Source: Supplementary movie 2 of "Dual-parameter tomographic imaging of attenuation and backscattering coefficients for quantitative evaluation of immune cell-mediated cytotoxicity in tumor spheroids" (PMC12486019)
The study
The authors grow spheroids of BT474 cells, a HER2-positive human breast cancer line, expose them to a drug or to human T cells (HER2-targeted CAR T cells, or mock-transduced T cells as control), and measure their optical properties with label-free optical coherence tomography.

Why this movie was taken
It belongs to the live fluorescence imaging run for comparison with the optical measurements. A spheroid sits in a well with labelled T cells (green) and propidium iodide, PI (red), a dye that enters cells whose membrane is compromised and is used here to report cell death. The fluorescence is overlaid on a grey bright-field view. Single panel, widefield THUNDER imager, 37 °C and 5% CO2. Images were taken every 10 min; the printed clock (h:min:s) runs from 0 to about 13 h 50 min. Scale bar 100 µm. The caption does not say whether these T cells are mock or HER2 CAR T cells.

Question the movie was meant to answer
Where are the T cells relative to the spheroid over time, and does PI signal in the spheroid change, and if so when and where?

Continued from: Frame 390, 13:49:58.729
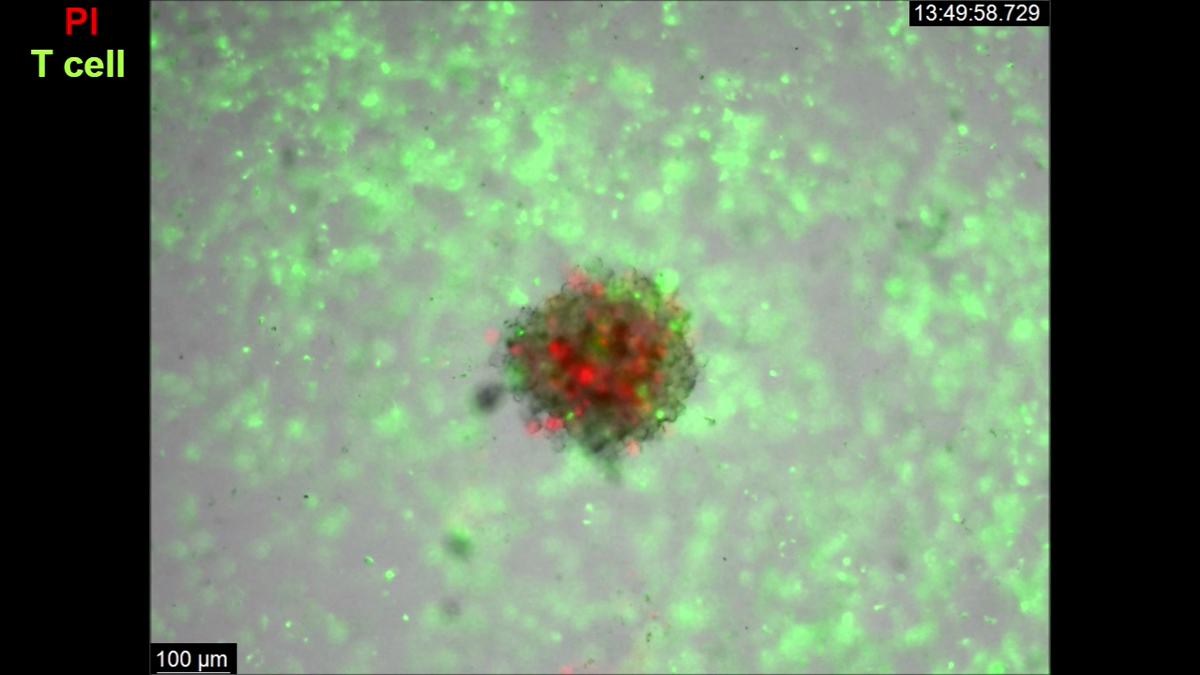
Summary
This is the mock T-cell control, named in the movie's opening title. T cells gather on a cohesive BT474 spheroid first, and cells in it lose membrane integrity hours later, but the study's untreated spheroid loses membrane integrity too. At 0 h the tumour ball, about 220 µm across, has a smooth rim, almost no PI, and T cells mostly scattered around it. T cells collect on its surface from about 20 minutes, and by 3 h they cover much of its upper part and pack against its upper rim. They arrive by a collective inward drift from all sides, about 15 µm per 10 minutes in the first hours and almost nil after 10 h, so settling or currents probably deliver them and adhesion retains them. The ball itself turns by about 50° in the first 2 h. PI foci appear in the left half at about 2 h, and PI then climbs continuously, faster after about 10 h. The rim loosens on the left by 5 h 30 min and around most of the edge by 6 h 30 min, probably through blebbing and failing adhesion. PI is distinct in the right half from about 6 h 10 min and reaches the margin broadly after about 11 h 20 min. At 13 h 50 min the BT474 mass still coheres, its outline about 20% larger in area.

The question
T cells are mostly dispersed at 0 h, concentrated on and above the spheroid at 3 h, patchy across it at 5 h 30 min, and sparser on it at 10 h 40 min and 13 h 50 min, though some remain at the upper right. PI clearly rises: nearly absent at 0 h, a few left-side foci at 3 h, many interior foci at 10 h 40 min, and most of the interior plus rim foci at 13 h 50 min. Depth is unresolved, so surface attachment, entry and overlap cannot be separated, and PI does not distinguish dying BT474 cells from dying T cells. The study's other movies set the scale. Without T cells, the spheroid also gains many PI foci and a knobbly, swollen rim; by the same display threshold about half its interior is PI-positive at the end, against nearly nine tenths here. With CAR T cells the whole mass becomes PI-positive and spreads to about twice its area. Much of the PI here is therefore probably background death from culture or imaging, with any added effect of mock T cells unproven from one spheroid each and unknown display scaling. In another BT474 assay, mock T cells left viability unchanged, but settled dead T cells raised a dead-cell stain (PMC8744335).

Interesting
First, the rim becomes knobbly by 6 h 30 min, mostly without PI there; marginal PI becomes prominent only after about 11 h 20 min. The untreated spheroid does much the same, so surface cells probably lose adhesion or bleb under these conditions without T-cell attack. The order is fairly clear, the cause uncertain. E-cadherin and annexin V imaging, with caspase inhibition and an unilluminated well, could test it.

Second, PI starts outside the densest T-cell label, and that label weakens over the spheroid as PI rises. Weak core cells may die independently, as without T cells; T cells may also leave or die, and the label may bleach. Yet PI rises earlier here than in the untreated spheroid. Replicates with separately labelled tumour cells, imaged by confocal or light-sheet microscopy, would show whether mock T cells add death or only add dead T cells.

Third, T cells without a HER2 receptor still converge on the tumour and form clumps away from it, some of which later disperse. Gathering is therefore not evidence of target recognition. Passive transport is the likeliest driver, since neighbours and debris move together; adhesion may hold the clumps. LFA-1 blockade, T-cell-only wells and flow-tracking beads could separate these.

